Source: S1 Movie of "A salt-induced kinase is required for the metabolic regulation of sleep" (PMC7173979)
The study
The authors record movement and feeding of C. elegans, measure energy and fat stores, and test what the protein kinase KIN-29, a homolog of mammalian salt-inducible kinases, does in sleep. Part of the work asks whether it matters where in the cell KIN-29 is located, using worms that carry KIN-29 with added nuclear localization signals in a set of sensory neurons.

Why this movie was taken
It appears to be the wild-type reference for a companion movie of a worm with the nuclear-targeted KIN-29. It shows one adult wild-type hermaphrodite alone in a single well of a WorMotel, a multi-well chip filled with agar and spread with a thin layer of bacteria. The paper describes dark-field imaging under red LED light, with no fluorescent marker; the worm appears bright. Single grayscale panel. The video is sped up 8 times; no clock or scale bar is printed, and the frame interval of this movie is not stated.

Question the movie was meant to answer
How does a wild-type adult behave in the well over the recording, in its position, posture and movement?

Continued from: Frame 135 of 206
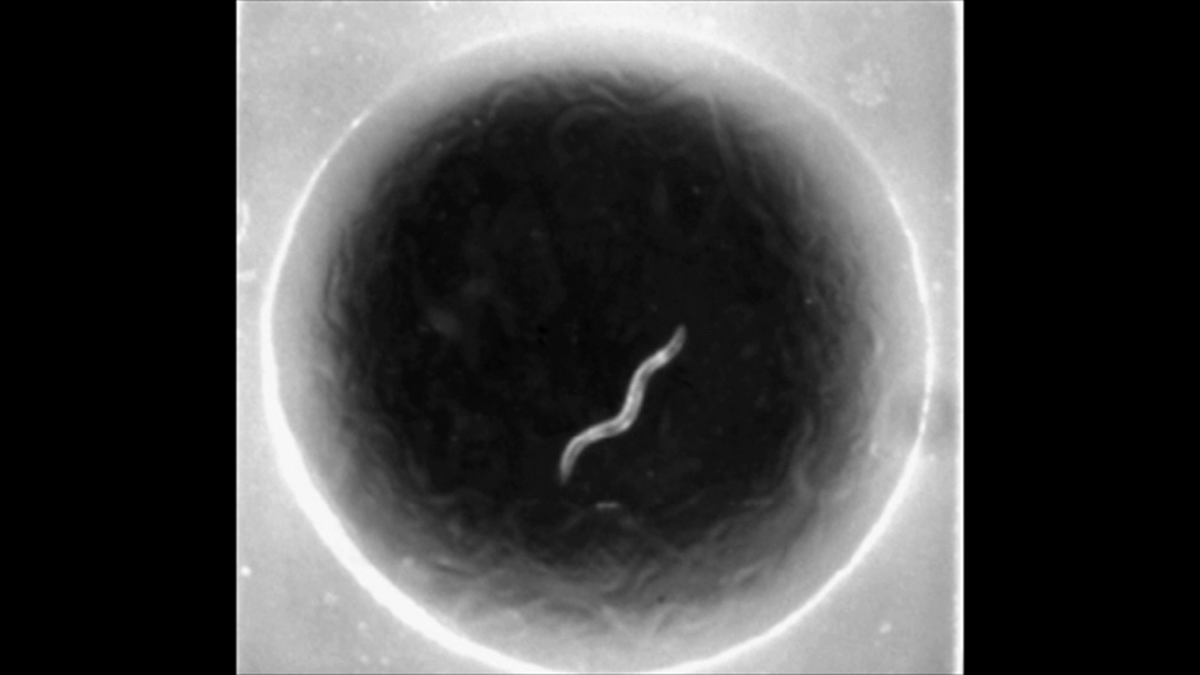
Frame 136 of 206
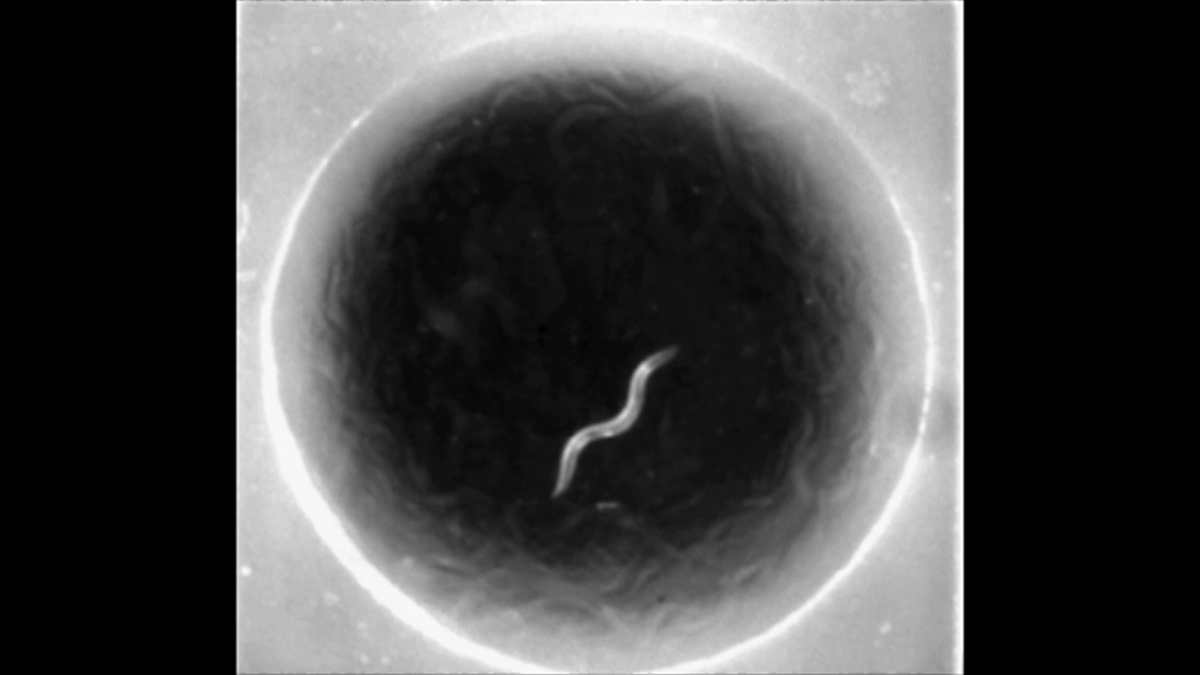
The worm switches back to reverse: the weak forward drive of the last note gives way to a short backward slide along its own track. The bright spot at the front of the intestine shifts rearward by about 11% of a body length and the tail tip by about 8%, while the main trunk bends stay almost fixed on the agar. Both ends moving the same way means the whole body slid through its bends, so this is not just head steering or muscle relaxation. Backward AVA/A-type motor drive probably briefly outweighs forward drive.

The tail, now leading, straightens out of its former curve and begins to tip the other way, as expected if a new bend is starting there. The head is drawn back roughly along the path the anterior trunk had occupied, so its new angle may be partly passive. The whole shift falls between two successive camera images, whereas the earlier creep took many to cover a similar distance, so this reversal is truly brisker. It argues against quiescence and fits dwelling.

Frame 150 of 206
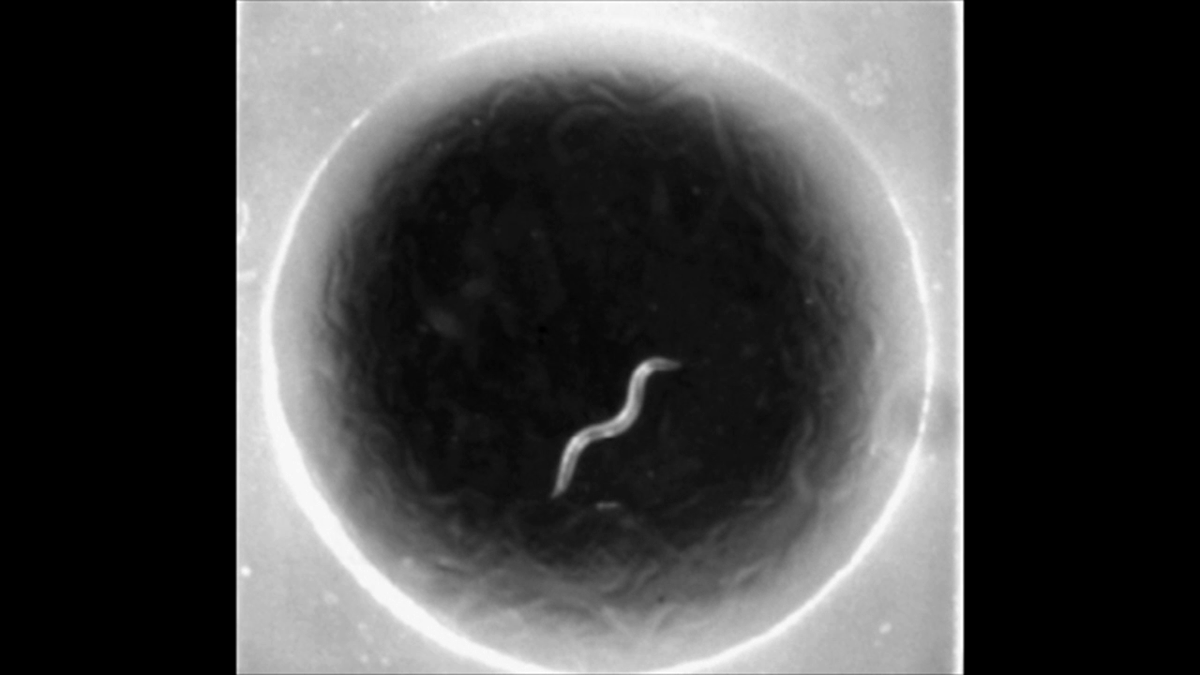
The worm has stopped travelling and moves little but its head, so the short reversal of the last note has ended without a forward run replacing it. The head bends to one side, straightens again, then bends more deeply to the same side and holds that hook. Meanwhile the trunk bends, the bright spot at the front of the intestine and the tail stay in place to within about 2% of a body length: the body settles back slightly at first, then barely moves.

Head and neck muscles have their own motor neurons, including RMD and SMD, so they can work while forward and backward drive to the trunk are weak or balanced. This is probably local searching or grazing during dwelling, and the repeated bending argues against quiescence, although feeding remains unseen. The still trunk may keep its shape partly by muscle tone and partly because the fluid film and its own groove hold it. The tail bend I suggested was starting has not developed.

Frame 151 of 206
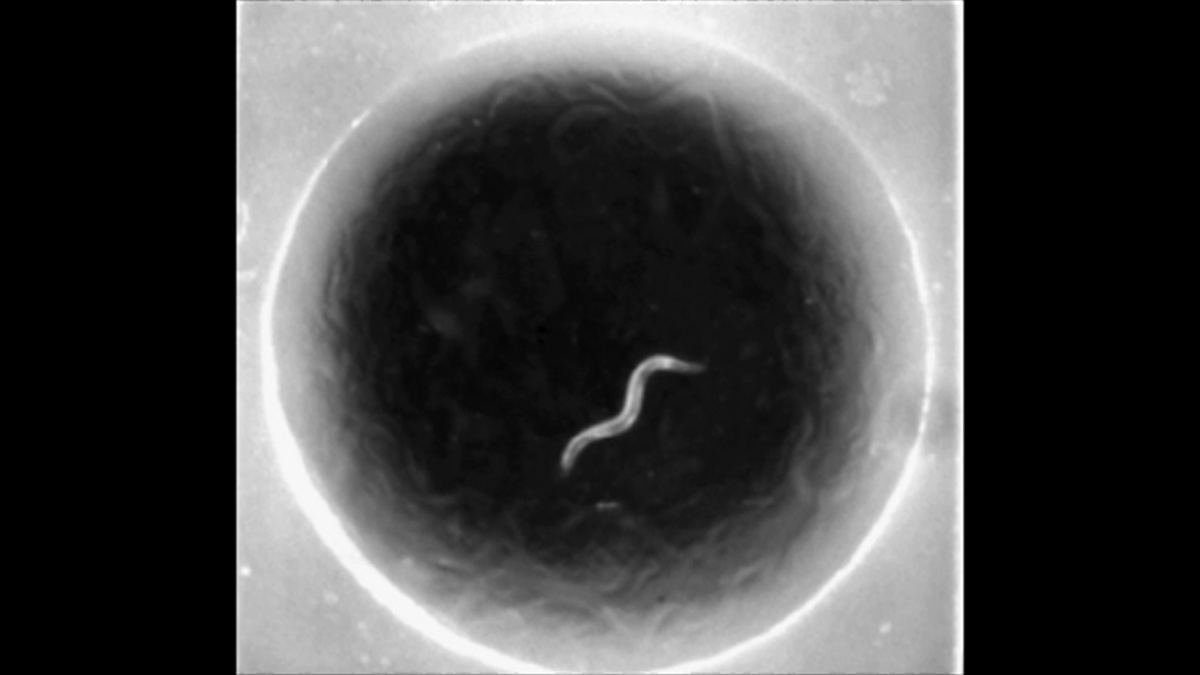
The worm resumes forward crawling: after bending only its head, it now recruits the whole trunk and moves ahead by a little over a tenth of a body length. Head tip, the bright spot at the front of the intestine and tail all advance by similar amounts, while the main trunk bends stay nearly fixed on the agar. The body has therefore slid through its own bends with little slip, rather than just extending its head.

The hook held at the head now lies farther back, as the bend behind the head, and the head reaches out beyond it. The tail is drawn into the curve the rear trunk had occupied. Forward AVB/B-type drive has probably regained the upper hand, with the head bend being passed to the neck and anterior trunk. This more than recovers the ground lost in the last reversal and argues further against quiescence, but one small advance could still be part of dwelling.

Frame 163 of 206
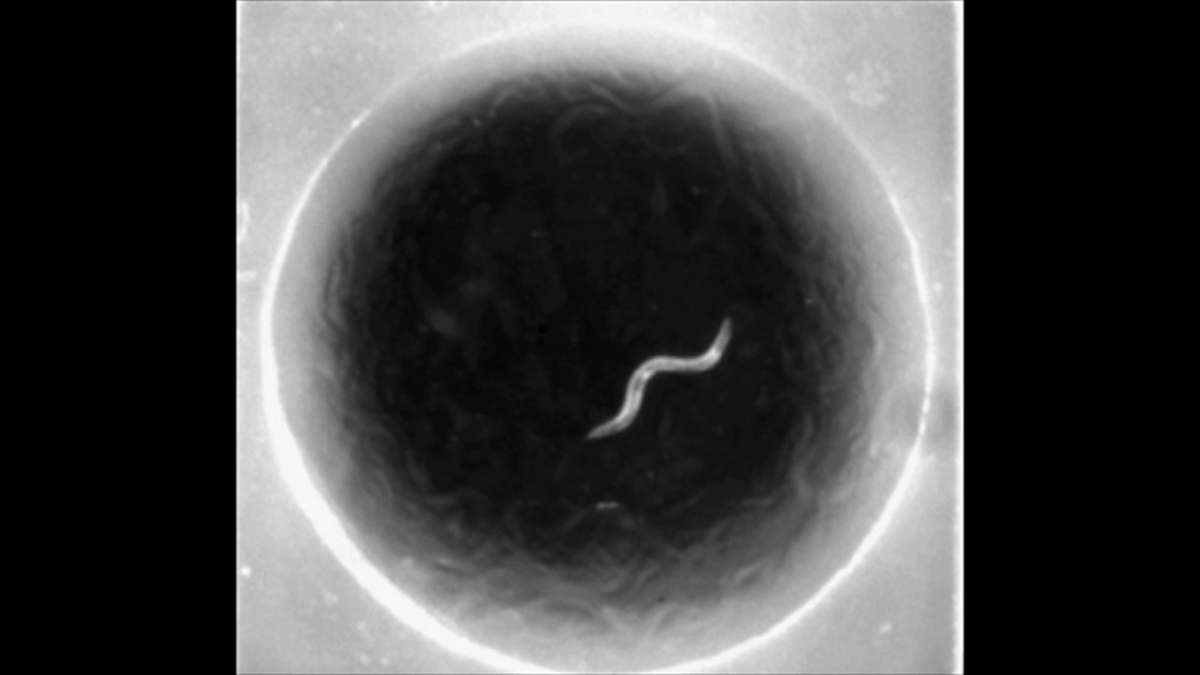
The worm turns its small advance into a more sustained forward run: head, anterior-intestinal bright spot and tail all move ahead by about a fifth of a body length. The two main trunk bends stay almost fixed on the agar while the body slides through them, and the tail is pulled out of its terminal curve, so this is low-slip crawling, probably with AVB/B-type forward drive dominant.

The head, previously angled to one side, swings to the other, hooks sharply near the pharynx–intestine boundary and then opens as it extends along the new heading. Head and neck muscles have thus begun a bend of opposite sign, which the trunk now starts to enter. Full dorsal–ventral alternation has returned, unlike the earlier one-sided nodding over a still trunk.

This is the largest net forward gain since the early run, and it makes quiescence during the preceding slow phase still less likely. It could begin renewed roaming, but a brief relocation within dwelling remains possible.

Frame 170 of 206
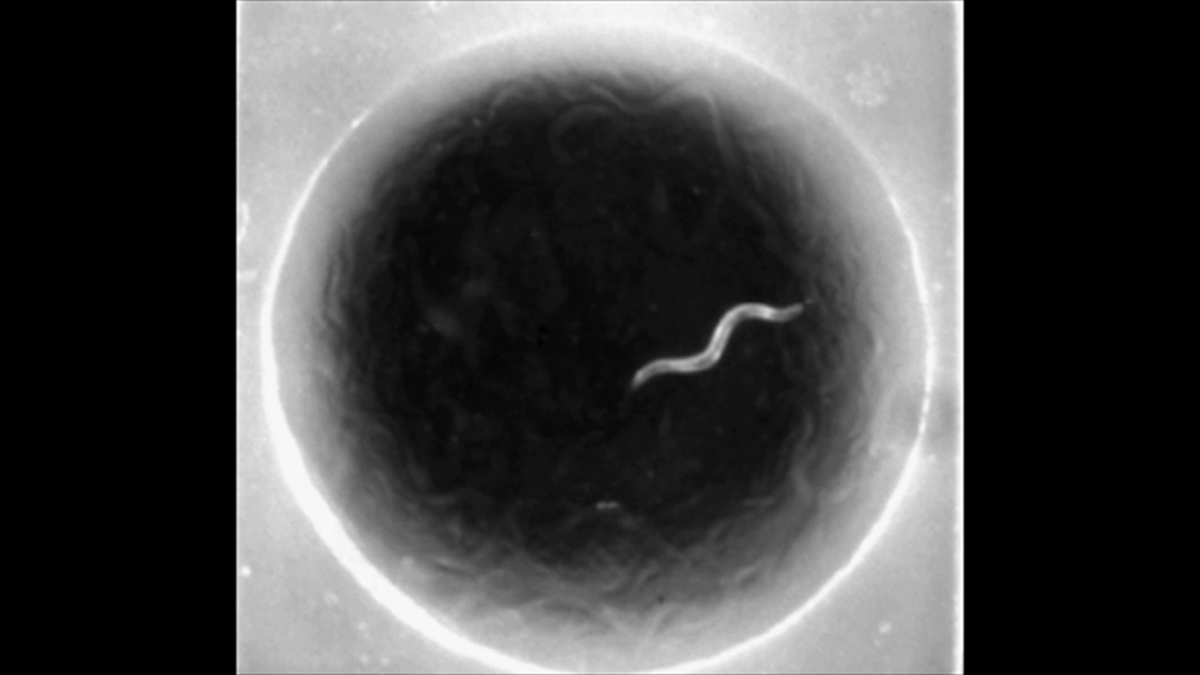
The worm's renewed forward crawl is now a full run: it covers a little over a third of a body length toward the opposite side of the well, at about the same average pace as its first run. The bend that began near the pharynx–intestine boundary keeps its place on the agar but now lies at mid-body, and the old mid-body bend has reached the tail, which is drawn out of the furrow behind it. The wave is therefore passing along the whole body with little slip, probably with AVB/B-type drive firmly dominant.

The head curves to one side and then starts a smaller bend the other way, so new bends are being made in alternation and handed rearward without a break. This favours renewed roaming over the brief relocation I kept open, although a return to dwelling is still possible. The head now reaches the inner margin of the track-rich periphery, and nothing suggests quiescence.

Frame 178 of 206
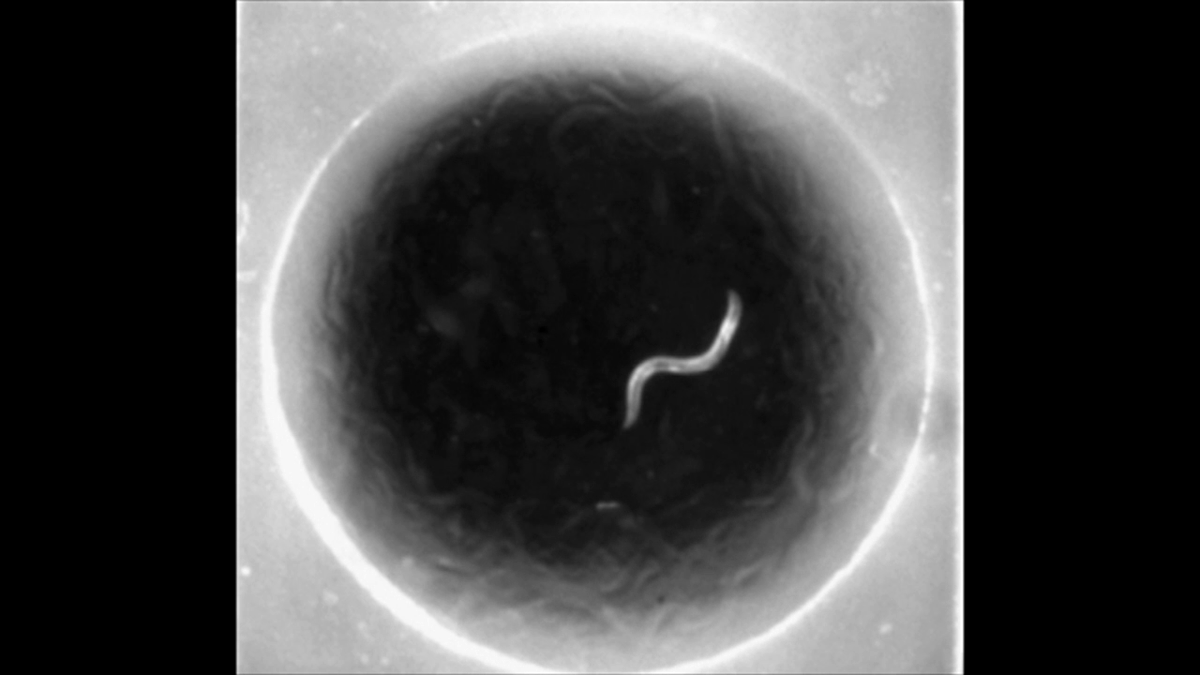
The worm breaks off its forward run and reverses, so forward drive has given way to backward drive, probably AVA/A-type. The tail and the bright spot at the front of the intestine both shift rearward by just under a fifth of a body length, while the mid-body bend stays nearly fixed on the agar. The whole body has therefore slid backward with little slip, and the tail curves into a new path behind it.

Travel then nearly stops, and the head swings to the opposite side and curls, deepening the bend of the anterior trunk. Head and neck muscles are probably reorienting the worm, as often happens after reversals in *C. elegans*, but there is no tight omega turn. The reversal takes the head back from the track-rich periphery; whether something there triggered it or it was spontaneous cannot be told.

This weakens the renewed-roaming reading: the run may have been a relocation between dwelling bouts. The active reversal and head swing still argue against quiescence.

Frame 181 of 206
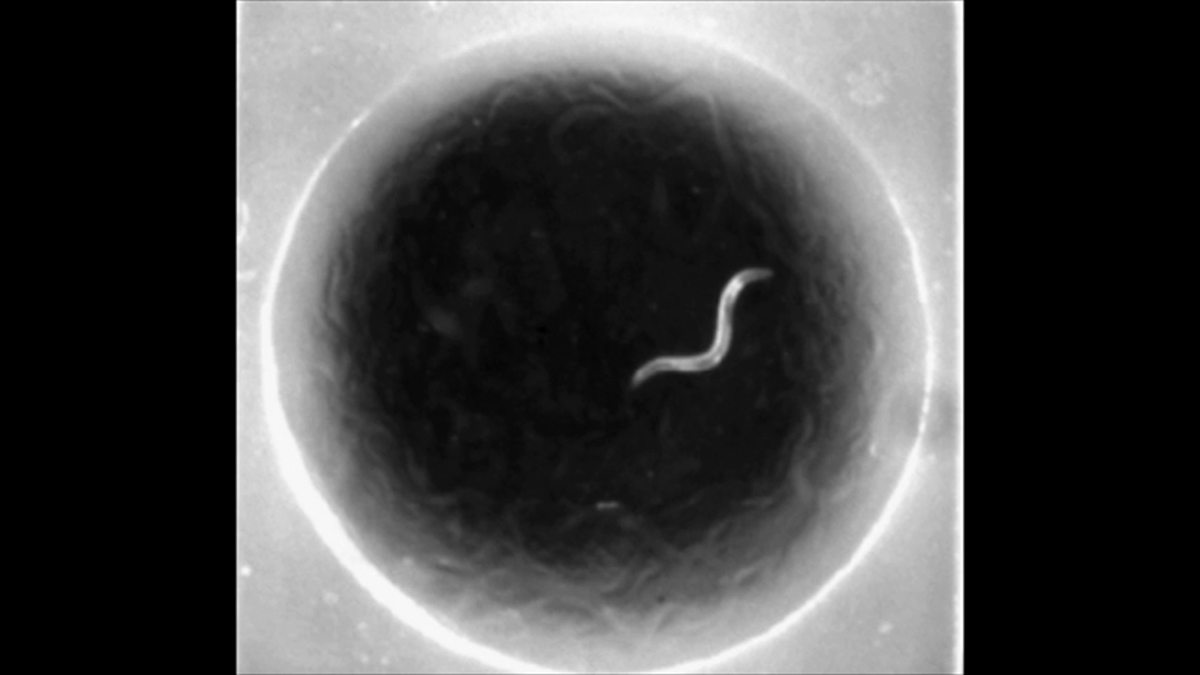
The worm ends its reversal and crawls forward again, so forward AVB/B-type drive has probably regained control. Tail and anterior-intestinal bright spot both advance by about a fifth of a body length, roughly recovering the ground lost in the reversal. The bend that lay ahead of mid-body stays almost fixed on the agar but now lies behind it, and the tail is drawn forward into the curve left by the rear trunk, so the whole body wave is engaged with little slip.

The head, last curled toward one side, now bends strongly the opposite way at about the pharynx–intestine boundary. Head and neck muscles are therefore making the next alternating bend rather than continuing the earlier curl into a tight turn. The head again points toward the track-rich periphery, which argues against lasting avoidance of that region. Renewed roaming and dwelling with short reversals both remain possible, but the worm is clearly awake.

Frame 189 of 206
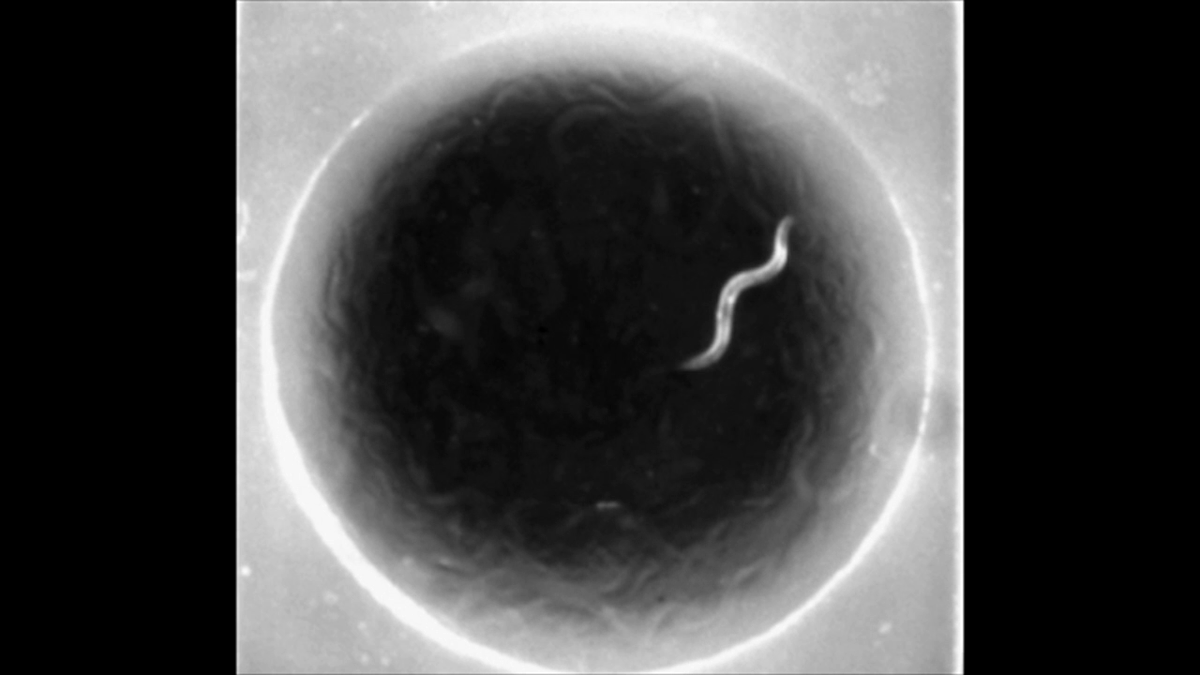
The worm keeps crawling forward and now passes the point where it last reversed, so that reversal was a brief interruption rather than the end of forward travel. Head and tail both advance by about a quarter of a body length. The bend that lay just behind the head stays in place on the agar but now lies near mid-body, while the tail slides out of its terminal curve and along the rear trunk's path, so AVB/B-type forward drive probably still dominates.

On reaching the inner margin of the track-rich periphery, the head bends to the opposite side, then its tip begins to tilt back. Head and neck muscles are therefore alternating again, and the new bend points the head more along the margin than straight at the wall. This could be ordinary undulation or a response to the edge. Continued travel shifts the balance back toward roaming, though one short run cannot exclude dwelling; quiescence is not seen.

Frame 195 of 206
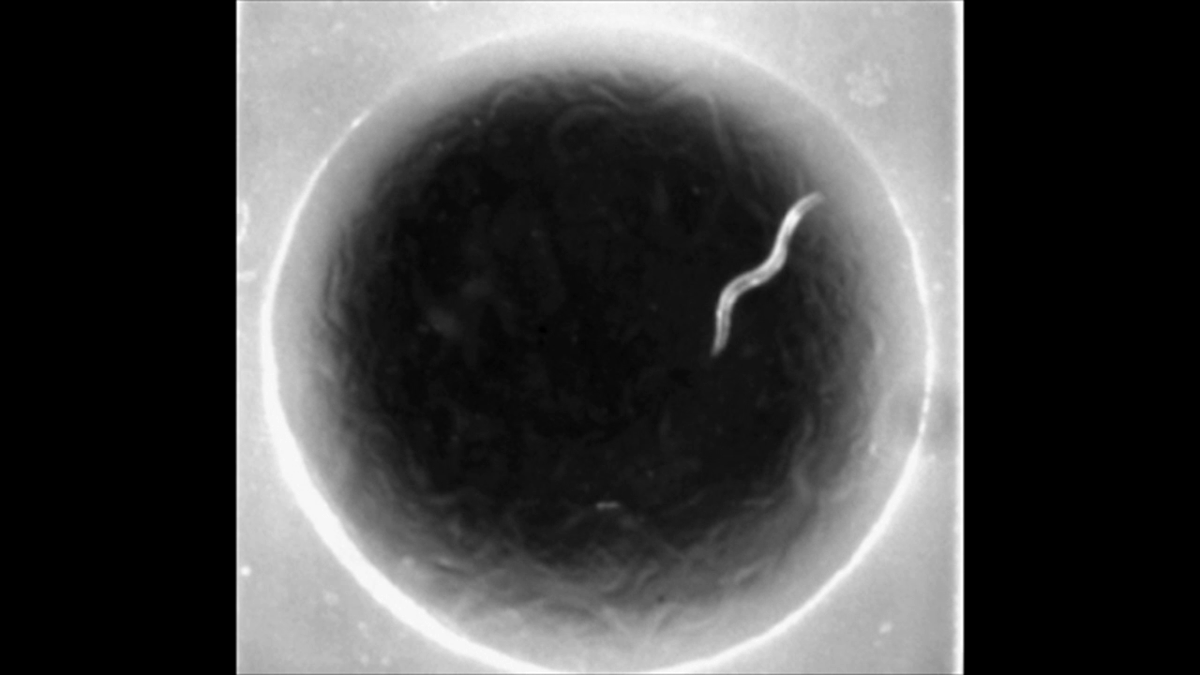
The worm keeps its forward run going and carries its head into the track-rich periphery, so AVB/B-type drive probably still dominates and the worm is awake. Head and tail both advance by about a fifth of a body length. The tail is drawn out of its terminal curve into the path of the rear trunk. The bend that lay just behind the head stays almost in place on the agar but now sits nearer mid-body, so the body wave is still moving tailward with little slip.

The slight tilt at the head tip has grown into a full bend behind the head, turning it toward the wall. Head and neck muscles have therefore completed the next alternation, and the earlier turn along the margin now looks like ordinary undulation rather than steering away from the edge. The run has now crossed from mid-well to the opposite edge zone with one brief reversal, which favours roaming, though feeding is still unseen.

